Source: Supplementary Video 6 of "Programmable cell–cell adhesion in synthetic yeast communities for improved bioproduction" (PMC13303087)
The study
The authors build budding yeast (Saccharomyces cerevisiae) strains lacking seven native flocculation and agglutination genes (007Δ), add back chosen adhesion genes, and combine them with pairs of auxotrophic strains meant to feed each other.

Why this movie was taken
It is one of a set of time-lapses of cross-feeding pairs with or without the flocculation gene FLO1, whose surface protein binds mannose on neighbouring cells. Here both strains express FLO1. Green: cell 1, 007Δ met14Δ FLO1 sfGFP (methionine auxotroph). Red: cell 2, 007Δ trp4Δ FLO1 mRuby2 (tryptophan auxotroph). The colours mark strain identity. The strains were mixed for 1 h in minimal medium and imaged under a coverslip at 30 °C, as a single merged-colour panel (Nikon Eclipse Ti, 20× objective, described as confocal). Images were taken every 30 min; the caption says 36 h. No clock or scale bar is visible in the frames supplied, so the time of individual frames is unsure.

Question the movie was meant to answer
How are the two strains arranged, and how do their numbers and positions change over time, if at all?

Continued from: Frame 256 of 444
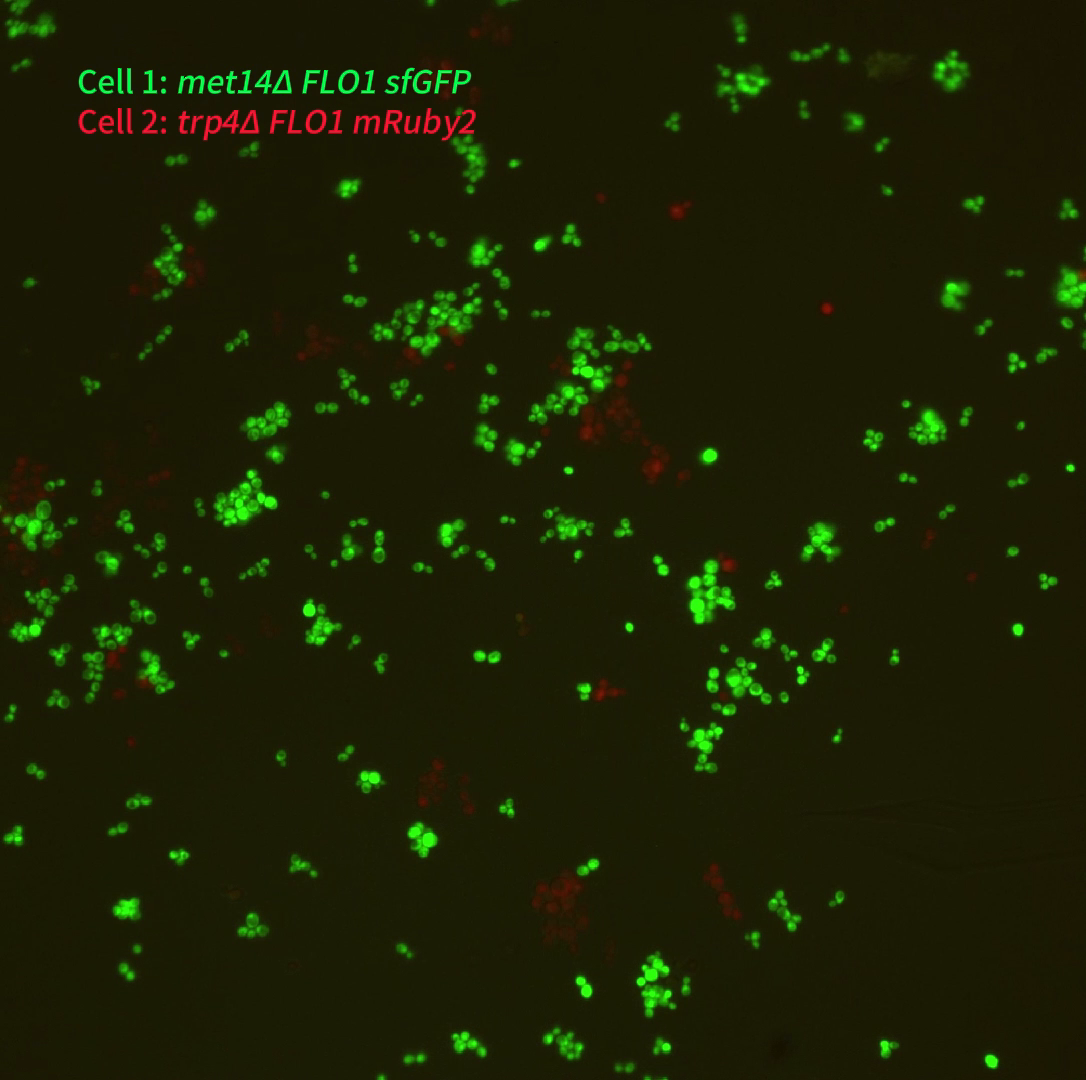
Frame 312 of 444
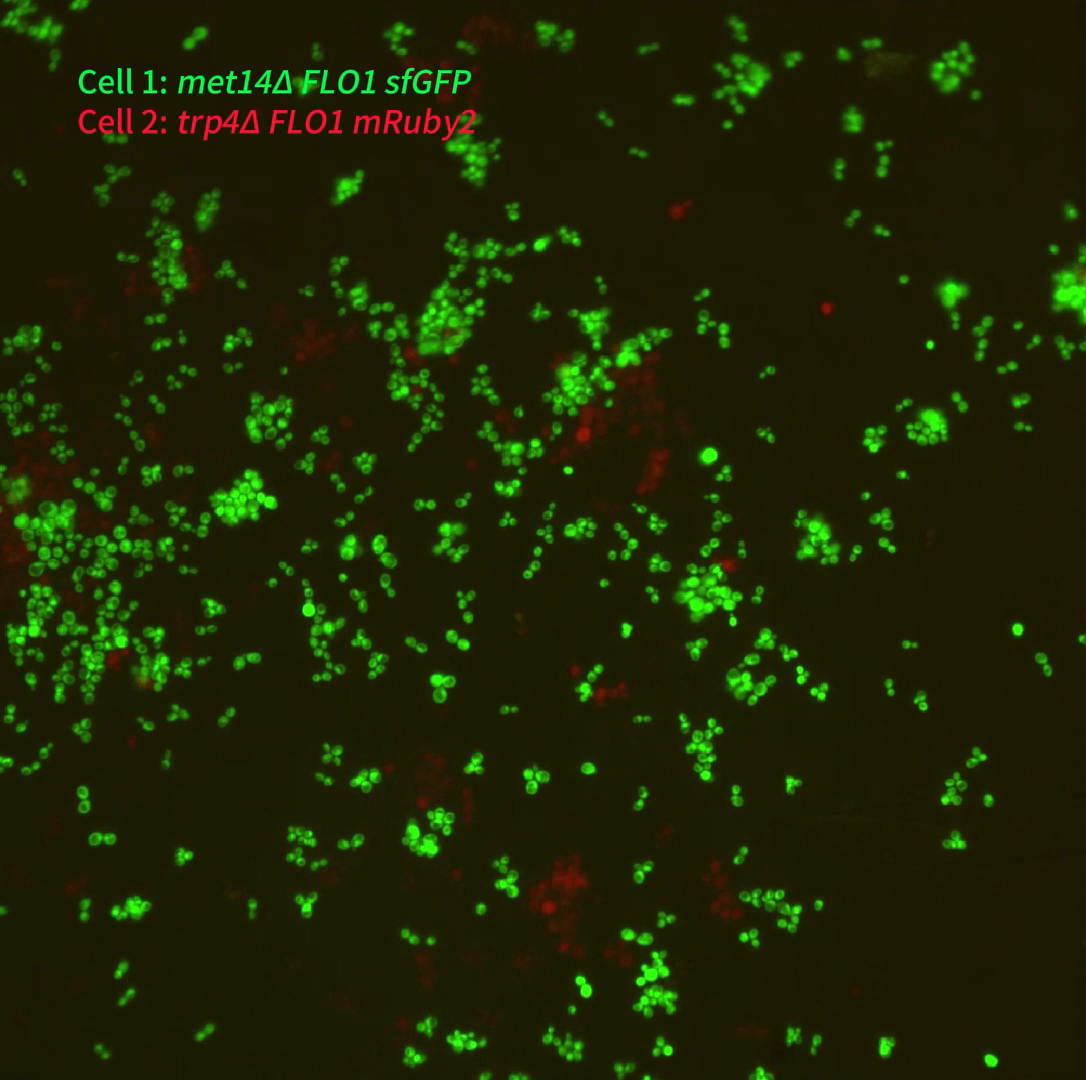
The met14Δ strain is still multiplying, with a moderate regional bias. Beside the large trp4Δ patch at the field's edge, separate met14Δ groups have merged into a loose carpet and about doubled their covered area in 5 h, whereas cover toward the sparser opposite side grew by about half. This is a first hint that being near many trp4Δ cells helps, perhaps through a broad gradient of methionine or sulfide rather than direct contact. It is only a hint: the difference is modest, and settling or drifting cells probably added to division where the carpet filled quickly.

The trp4Δ strain expands somewhat more slowly: its lower patch and central sector grew, and faint cells appeared elsewhere, some perhaps out of focus. One isolated trp4Δ cell remains undivided and bright, with few met14Δ nearby, which fits tryptophan shortage or quiescence. The bright met14Δ single beside the central trp4Δ sector has swollen further, to about 1.8 times its starting width, still without a bud.

Most carpet cells sit apart with visible gaps, and small groups have appeared in empty areas. Crowding, more than Flo1 binding, therefore seems to be bringing the strains together.

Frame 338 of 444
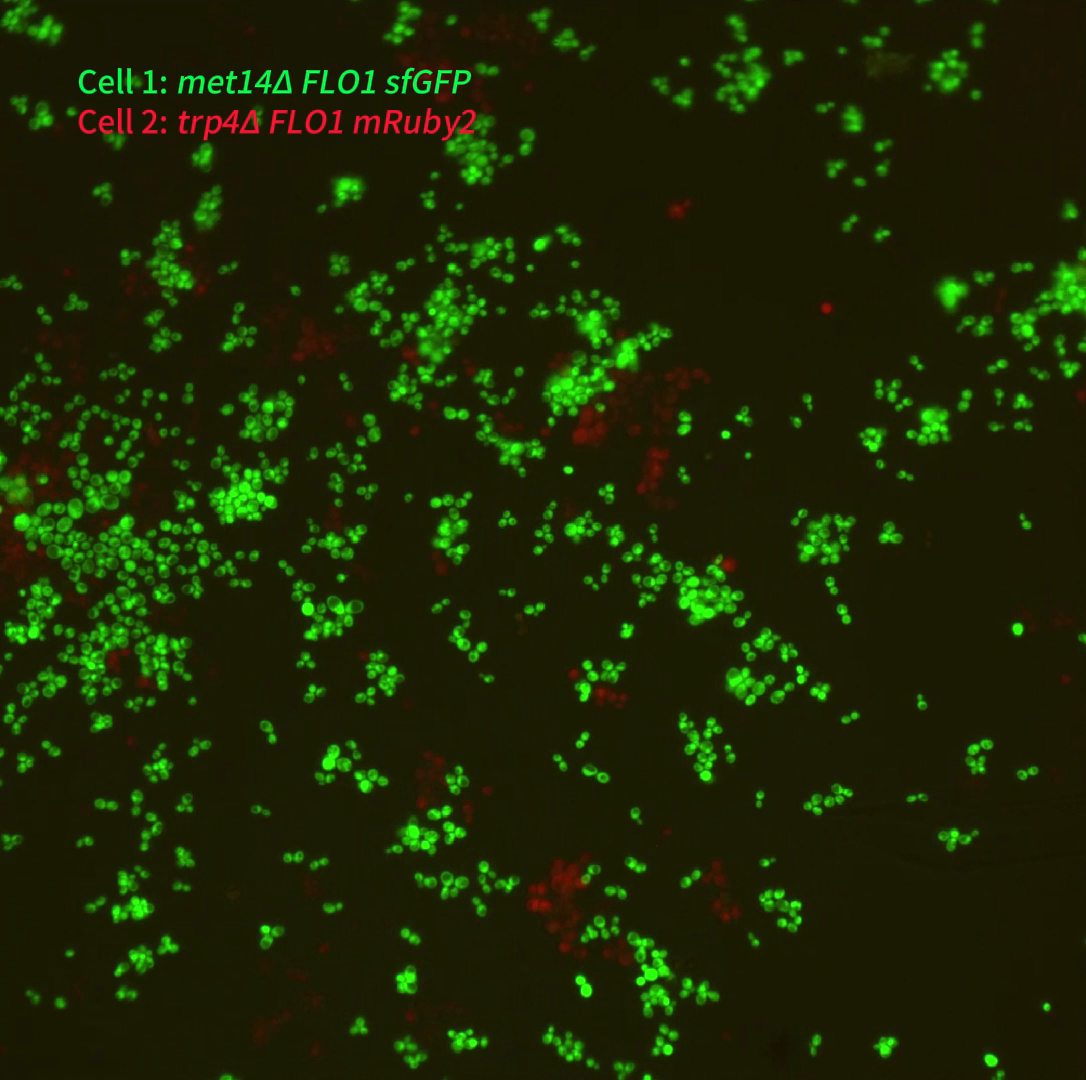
The met14Δ strain keeps dividing, and its gains stay uneven. In about 2 h, cover in and around the carpet rose by about a third, against about a tenth toward the opposite edge, where groups enlarged only modestly and gained satellites. The middle of the field, beside the larger central trp4Δ sector, gained less than a fifth, so growth does not simply track nearby trp4Δ. This weakens my suggestion of a local methionine gradient; starting numbers and arriving cells could explain the bias as well.

Arrivals are plain here. A loose set of met14Δ cells appeared in the gap below the carpet within one imaging step and had largely scattered by the next. Other met14Δ cells now border the lower trp4Δ patch, through division, drift or both, so new neighbours form without obvious clumping by Flo1.

The swollen, never-budded met14Δ cell beside the central trp4Δ sector has probably burst: it shrank by about a fifth in width in one step and vanished in the next, leaving a faint remnant in place. Lysis would release its cytosolic sfGFP this abruptly, along with amino acids, although I see no response around it. The trp4Δ sector near the centre spread outward slightly, while the isolated bright trp4Δ cell stayed undivided.

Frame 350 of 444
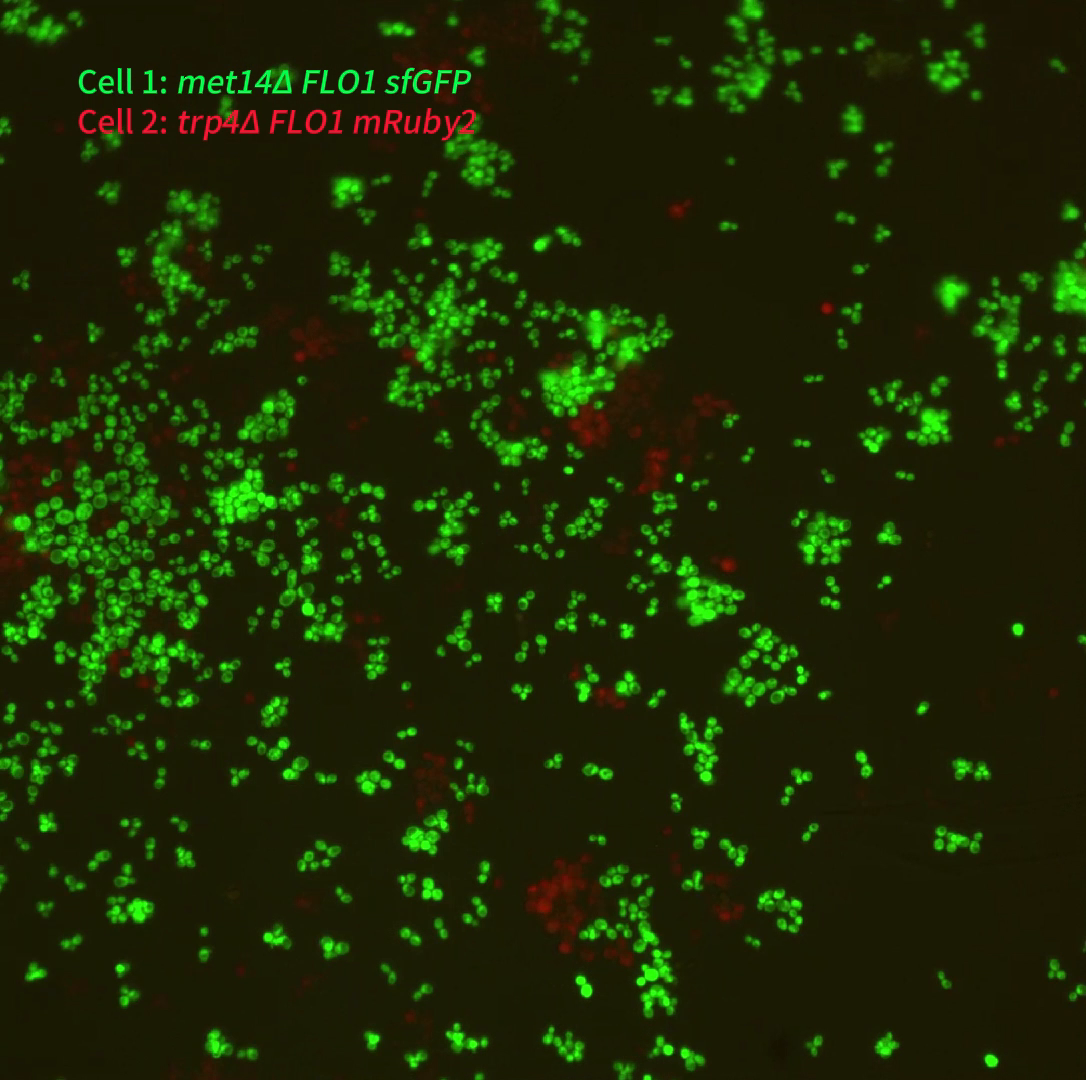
The met14Δ population is now rearranging faster than it can divide. Over about 1.5 h, in three imaging steps, the gaps below the carpet swapped many of their singles, pairs and small clumps: at each late step more than half of the met14Δ cover there left its place. Growth is much slower than that, with total met14Δ cover rising only about 5% per step. A group built around two large bright met14Δ cells held through most of the interval, then left its place. Fluid movement or weak attachment to the glass probably carries such cells. Some division surely contributes to the carpet's spread toward its compact neighbour, but arrivals make cell counts here a poor measure of growth.

Retention differs between groups: the compact met14Δ clusters and the trp4Δ patches largely keep their places while loose cells turn over around them. Flo1, incomplete mother–daughter separation or adhesion to glass could each hold those cores. A few met14Δ cells now lie beside the isolated bright trp4Δ cell, which remains undivided, so any effect of having partners nearby has yet to show.

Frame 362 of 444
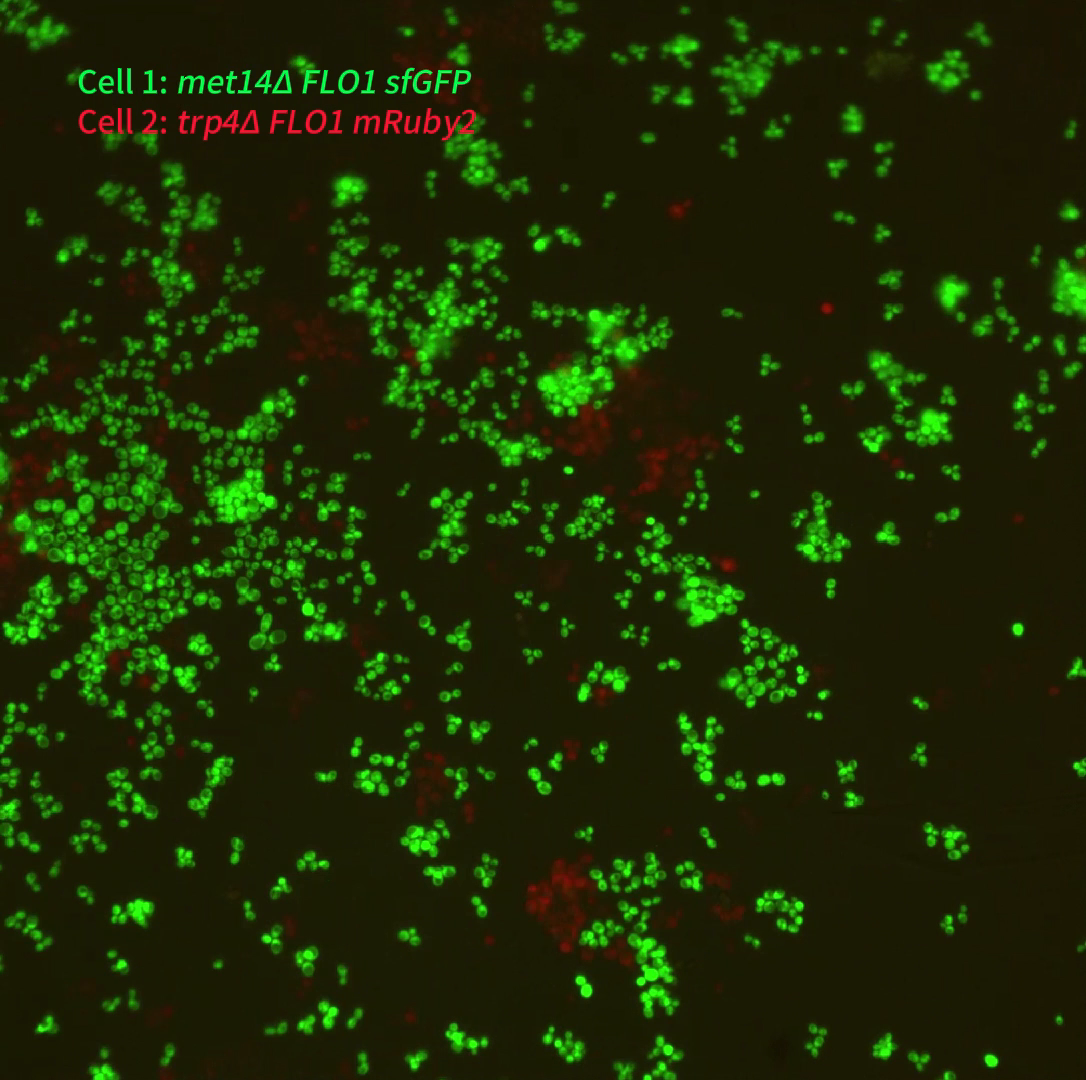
The met14Δ cells are still being redistributed in large numbers over about 1 h, in two imaging steps, so division can explain only part of the change. The carpet beside the large trp4Δ patch is denser and wider along its flanks, while most small clumps below it have been replaced. The sizeable met14Δ group near the far edge has mostly gone from its place, leaving a few cells, so I overstated how firmly met14Δ clusters stay put. If Flo1 bonds joined that group, they did not hold it.

The lower trp4Δ patch barely moves while met14Δ cells accumulate along one side, making a longer two-strain border. Division and arrivals probably both contribute. Near the centre, trp4Δ sectors look looser and dimmer, which could be spreading or a focus shift. The isolated trp4Δ cell remains undivided, and its nearby met14Δ cells have moved away, so partner proximity was too brief to test feeding there.

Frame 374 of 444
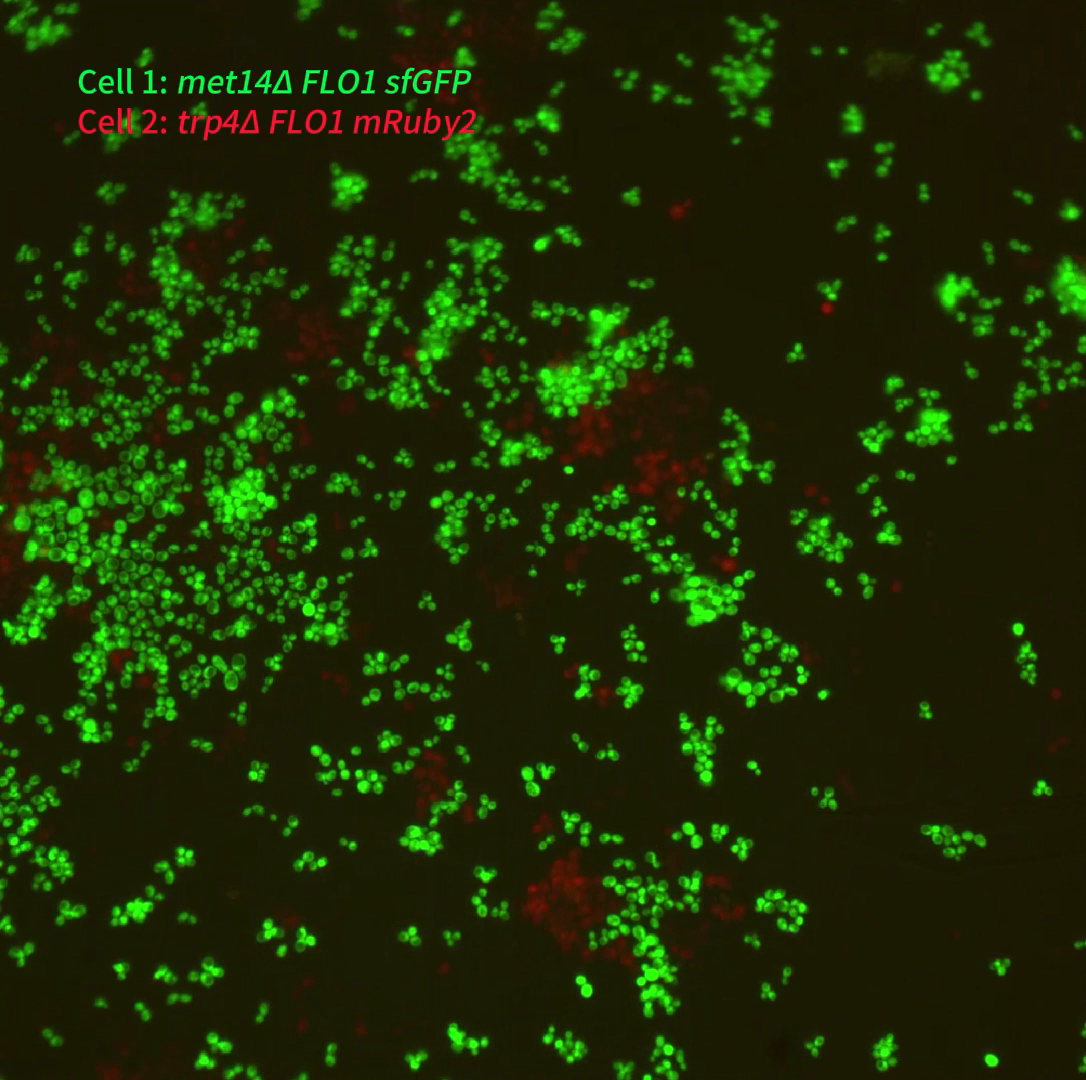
The carpet of met14Δ cells beside the large trp4Δ patch keeps consolidating while loose cells around it turn over, again in two imaging steps over about 1 h. Its flank toward the centre fills almost to confluence, too fast for division alone, so cells are probably also drifting in and lodging among settled ones. Just below, most small clumps and a short chain leave, and a new met14Δ cluster gathers at the field's edge. Clumps often move as twos to fours, so short-lived mother–daughter attachment or Flo1 bonds may hold them, but not to the glass.

The trp4Δ patches hold their places. The lower one broadens a little, by division or by cells coming into focus, while the central sector gains too little to see. Scattered faint trp4Δ cells appear and vanish, so mobility is not confined to met14Δ. The met14Δ border on the lower trp4Δ patch thickens, probably by both division and capture. A small met14Δ clump now touches the isolated trp4Δ cell, which is still undivided; whether this partner stays is the real test of Flo1 adhesion there.

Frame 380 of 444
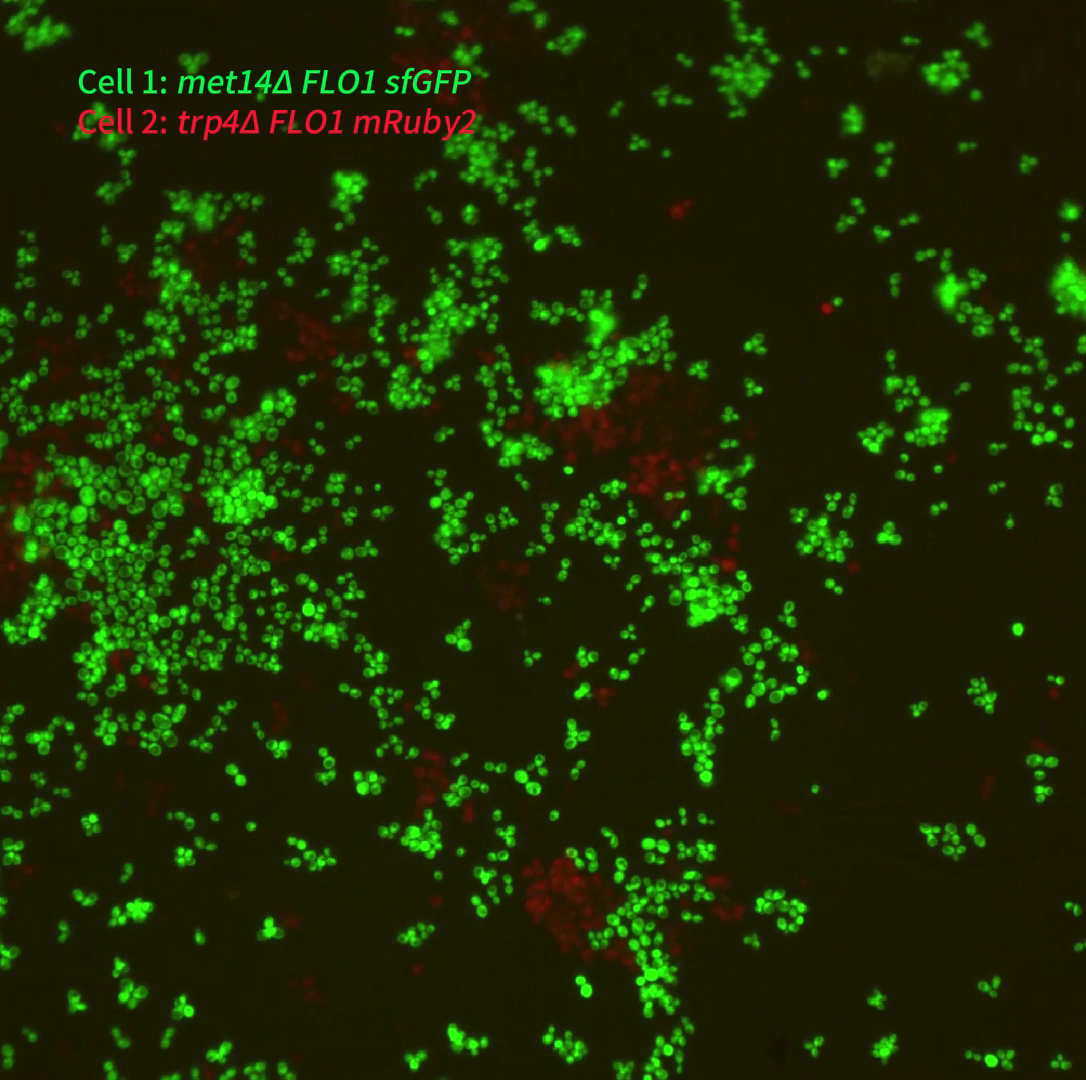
The met14Δ cells rearrange again, this time in a single imaging step (about 30 min), too short for a division cycle to explain the scale of change. The contact I flagged as a test has mostly failed: the met14Δ clump touching the isolated trp4Δ cell is gone, leaving one small cell beside it, and that trp4Δ cell is still undivided. Either Flo1 bonds did not form there or they were too weak to resist whatever moves these cells.

The new met14Δ cluster at the field's edge has also largely dispersed, so it was a brief gathering rather than a stable aggregate. A bright met14Δ cell on the far side stays put while the chain beside it leaves, suggesting that it holds the glass better than its neighbours.

Meanwhile the carpet's lower fringe broadens, and met14Δ cells newly border the central trp4Δ sector. The trp4Δ patches keep their places without clear growth, so the two-strain borders change mainly through met14Δ movement.

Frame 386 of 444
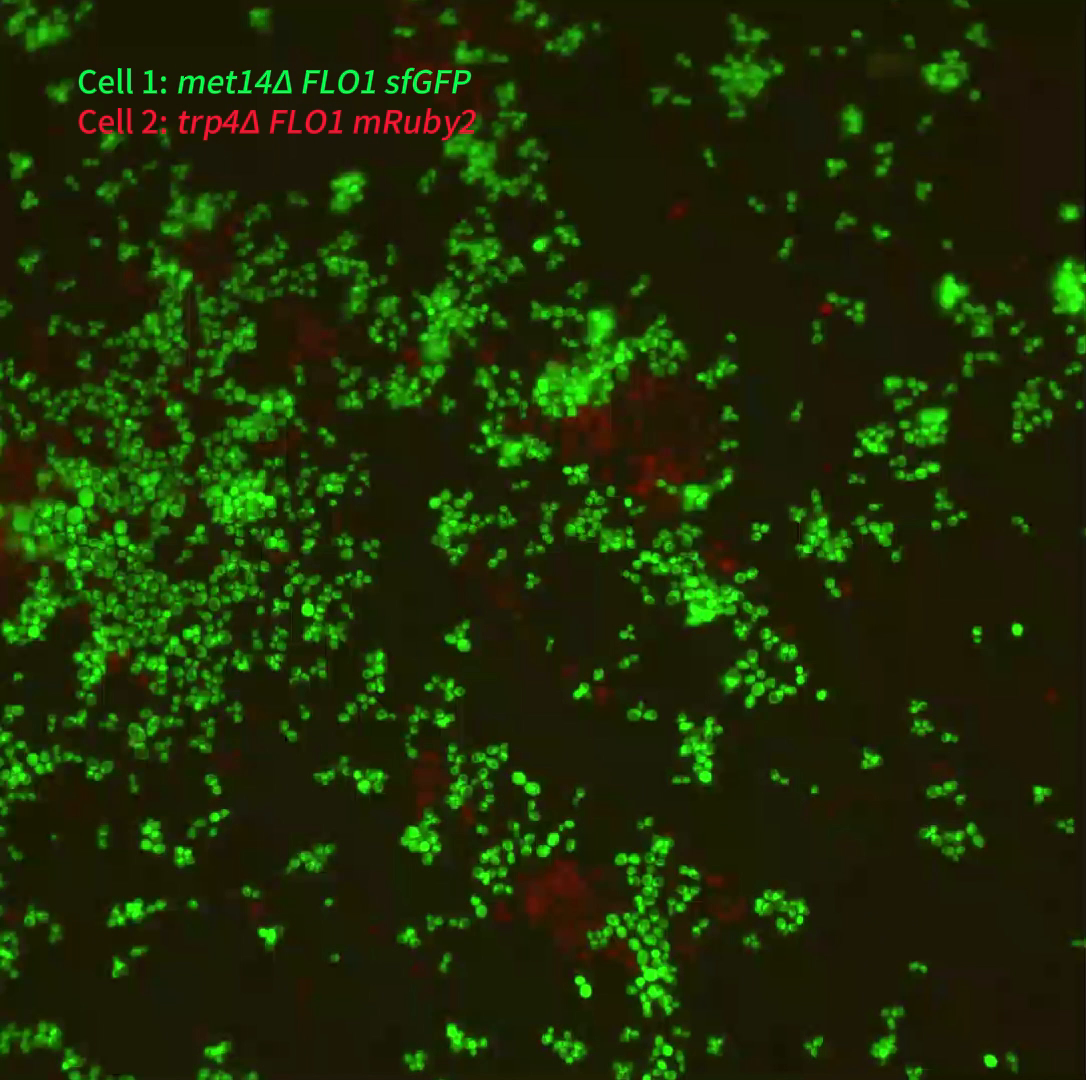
The met14Δ cells have turned over again within a single imaging step (about 30 min), mostly by exchange rather than net growth. Below the carpet, several small groups leave and others appear, with a denser cluster gathering at its outer edge. The far-side group near the long-undivided bright met14Δ cell is gone, while that cell again stays put. Repeated coming and going fits fluid drift and weak hold on the glass; the softer image here makes small buds and faint trp4Δ cells unreliable to judge.

Anchoring looks patchy: a ring-like met14Δ group beside the lower trp4Δ patch, and the dense core next to the central trp4Δ sector, keep their places. Flo1, persistent mother–daughter links or glass adhesion could each explain this. More met14Δ cells gather between the small trp4Δ cluster and the lower patch, probably mainly by arrival.

A new met14Δ clump sits beside the isolated, still single trp4Δ cell, so partners return there, but none has stayed long so far.

